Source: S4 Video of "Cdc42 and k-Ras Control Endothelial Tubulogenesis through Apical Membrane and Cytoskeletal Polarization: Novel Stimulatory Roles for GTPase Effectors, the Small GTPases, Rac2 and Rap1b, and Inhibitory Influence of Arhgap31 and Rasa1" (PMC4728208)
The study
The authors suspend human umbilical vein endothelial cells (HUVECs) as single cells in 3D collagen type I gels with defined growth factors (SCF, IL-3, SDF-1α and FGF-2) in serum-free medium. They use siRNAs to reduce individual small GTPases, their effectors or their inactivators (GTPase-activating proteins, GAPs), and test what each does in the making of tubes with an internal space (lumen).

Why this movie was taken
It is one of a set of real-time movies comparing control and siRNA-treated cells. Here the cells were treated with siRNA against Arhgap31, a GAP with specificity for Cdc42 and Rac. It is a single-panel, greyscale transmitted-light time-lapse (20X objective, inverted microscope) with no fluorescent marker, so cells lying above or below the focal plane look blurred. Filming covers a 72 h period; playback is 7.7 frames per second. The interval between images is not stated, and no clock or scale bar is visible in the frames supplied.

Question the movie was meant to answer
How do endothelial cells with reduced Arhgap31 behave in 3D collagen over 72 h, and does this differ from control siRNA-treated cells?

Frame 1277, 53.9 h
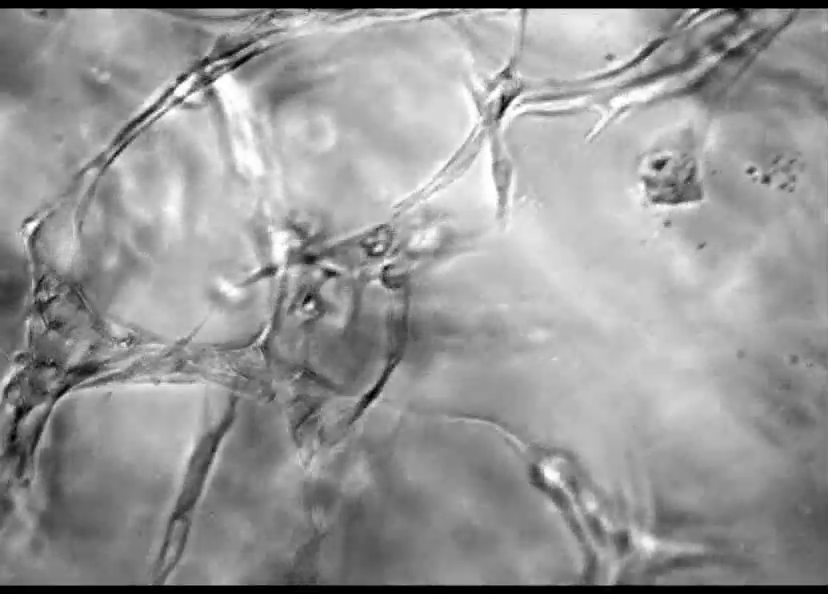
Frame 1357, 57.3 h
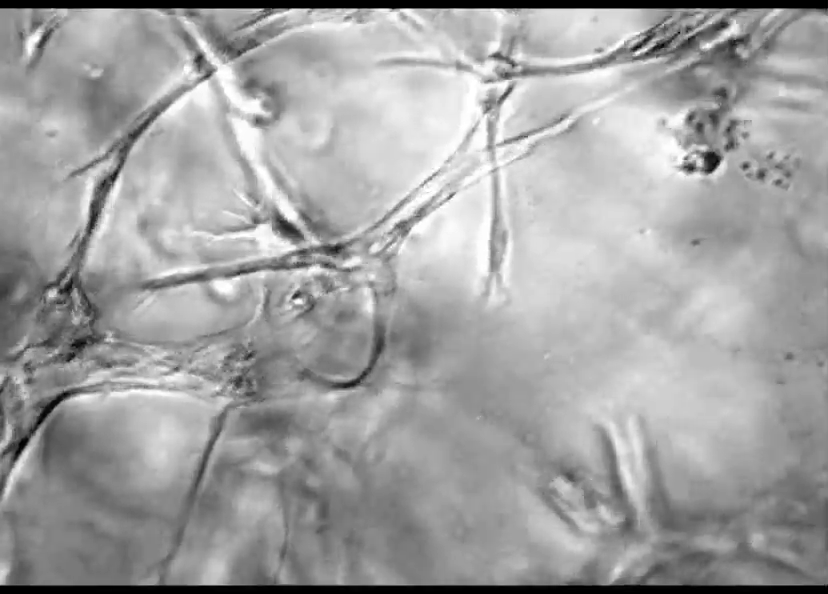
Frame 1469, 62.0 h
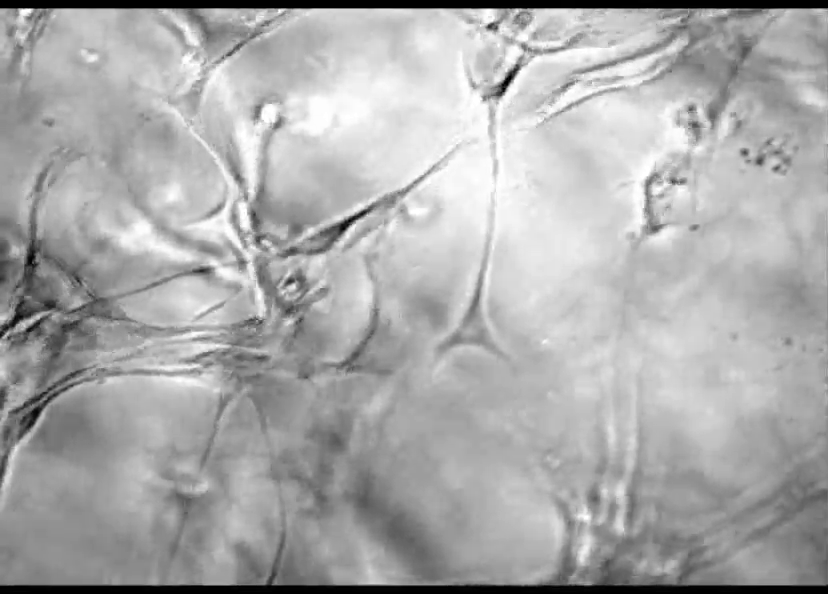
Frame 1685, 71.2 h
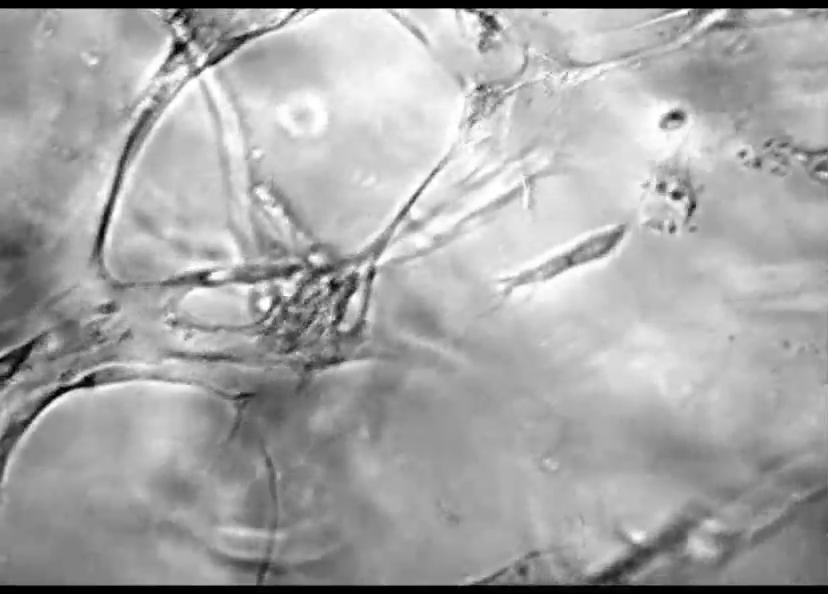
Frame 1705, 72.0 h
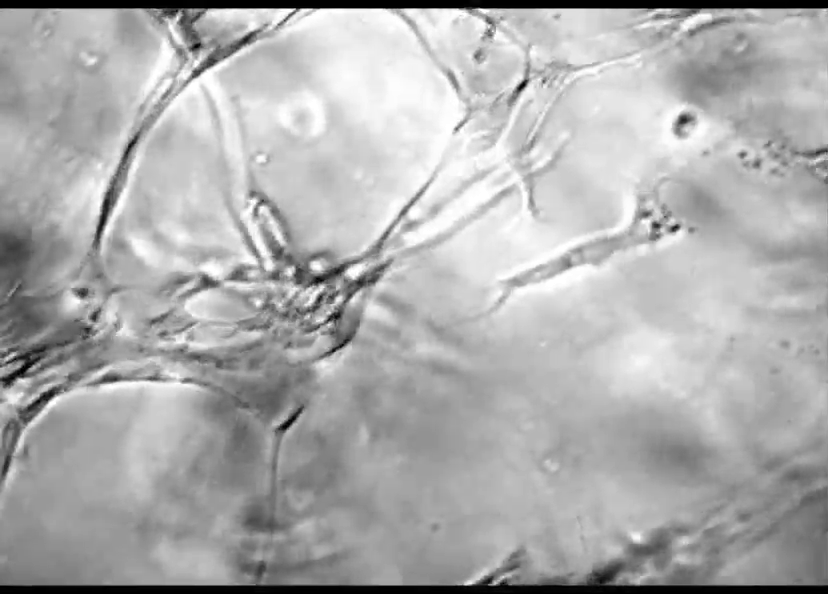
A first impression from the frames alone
The end of one cell's process detaches and becomes attached to a neighbouring assembly. Seen: a swelling near the process tip at 57.3-59.6 h becomes a forked foot by 61.7-62.0 h. It meets a process from the web at about 63 h and the stalk parts at about 63.7 h. The foot stays with the web as a club by 65.8 h while the stalk recoils. Inference: either a cytoplasmic fragment was torn off and kept by another cell, or the swelling was a whole cell body that had moved down the stalk and changed assemblies. The second would be cell exchange between branches; the first would be fragment transfer. Both would be worth describing, and the movie cannot tell them apart.

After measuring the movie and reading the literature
A vessel cell leaves one strand, joins another
In one event in one movie, a body-like swelling crept along a thin arm for about 11 hours, touched a neighbouring strand, broke from the arm and stayed with the new strand, most likely as a whole migrating cell, though no nuclear label exists to prove it.

This report rests on one event in one field, with no nuclear or membrane label. The test that would decide between a whole cell and a torn fragment cannot be run here.

The reader saw a swelling on a long stalk become a forked foot, touch a neighbouring web and stay there when the stalk broke. All of that is in the pixels. The beginning is different. A thin process grows from the upper node first, and at 52.7 h a swelling enters it beside the node. It travels 144 px in 6.8 h. Its front divides into two prongs and spreads into a triangle. One prong meets the web's process at about 63.3 h. The stalk narrows to a thread at the rear of the foot and is parted at 63.8 h; its tip springs back 134 px in about 46 min. The foot becomes a club on the web and protrudes for over 5 h. I found no splice, and foot and stalk are continuous before the web arrives, so an overlying web process is unlikely.

A process extends, a body follows into it, and the rear lets go: this is ordinary migration of an elongated cell (established knowledge). A paler oval sits in the swelling in roughly 20 of 31 sampled frames, and again in the club at 1540-1549, but in 0 of 13 frames of the stalk. It resembles the oval in an undoubted cell body in S1. I infer a whole cell, at about 0.75. Several things count against certainty: the oval is unclear in about a third of the frames and in most of the triangle, it could be a vacuole or simply the pale centre of a thicker part, and the tail recoiled away from the body. A fragment remains possible.

In the S1 control a clear cell body moves out on a thinning tether, docks on another strand and loses the tether, but then returns to its original branch. Lasting transfer was seen in 0 of 5 other movies, which were sampled and not searched fully. Any role of Arhgap31 is untested.

The passages I read mention motility and, in other conditions, cells coming apart, but not this event; Figs 4 and 5 hold fixed images, vessel area and blots. Endothelial cells leaving one segment and integrating into a neighbour are documented in vivo (PMC4401640), and place-changing in sprouts in vitro (PMC6594931). What remains is a single unlabelled example in a flow-free gel, of low interest.

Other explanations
1. A nucleus-free piece of cytoplasm torn off and kept by the web (about 0.15). For: abrupt break, recoil of the stalk to its node, oval not continuous, no nuclear label. Against: the swelling came from the node and travelled as a unit; over 5 h of protrusion (cytoplasts can also protrude, so this is weak); S1 shows the same geometry with a plain cell body.

2. The foot always belonged to the web and overlay the stalk (about 0.04). Against: foot and stalk are continuous and in the same focus before the web's process arrives, and the foot develops from the travelling swelling. Depth itself was not measured.

3. Focus change, drift or splice (about 0.02). Against: no cut found, gradual change, neighbouring strands still in view at the break.

Remaining 0.04: something else, such as two cells in tandem where neither reading is complete.

Open within the best explanation: the recoiling stalk may be the cell's own abandoned tail or another cell's process.

Arhgap31 dependence: untested; one event, and a partial counterpart in a control.

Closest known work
Nearest, opened by passages: PMC4401640. In mouse retina and zebrafish, endothelial cells retract, migrate out of regressing segments and integrate into neighbouring vessels. Same: a cell leaves one strand and joins another. Differs: in vivo vessels under flow, labelled cells, many cases. What is left as new here is only one unlabelled example in a flow-free collagen gel.

Opened by passages: PMC6594931, overtaking and to-and-fro movement of tracked nuclei in aortic sprouts. Same: cells change place. Differs: no detachment across a gap.

Abstract openings only: PMC4401649 and PMC3795766, cell rearrangement in pruning; PMC4476149 and PMC3668949, transfer through nanotubes, nearest to the fragment reading but thin tubes; PMC4895392, CdGAP/ARHGAP31 in angiogenesis, nothing on this event in the opening.

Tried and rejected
Drift from fixed patches was unreliable over long spans because cells entered the patches. The first width trace lost the stalk at crossings and was redone. The kymograph gave only the general downward band. Volume comparison was dropped for lack of a scale. The oval count is unblinded and its stalk control is weak. Other movies: a cell with a tail in S5 (739-949) and a tethered cell in S9 (961-1225) did not transfer; a cord in S3 breaks at about 1396-1411 with no clear body crossing; no case in the S14 crop.

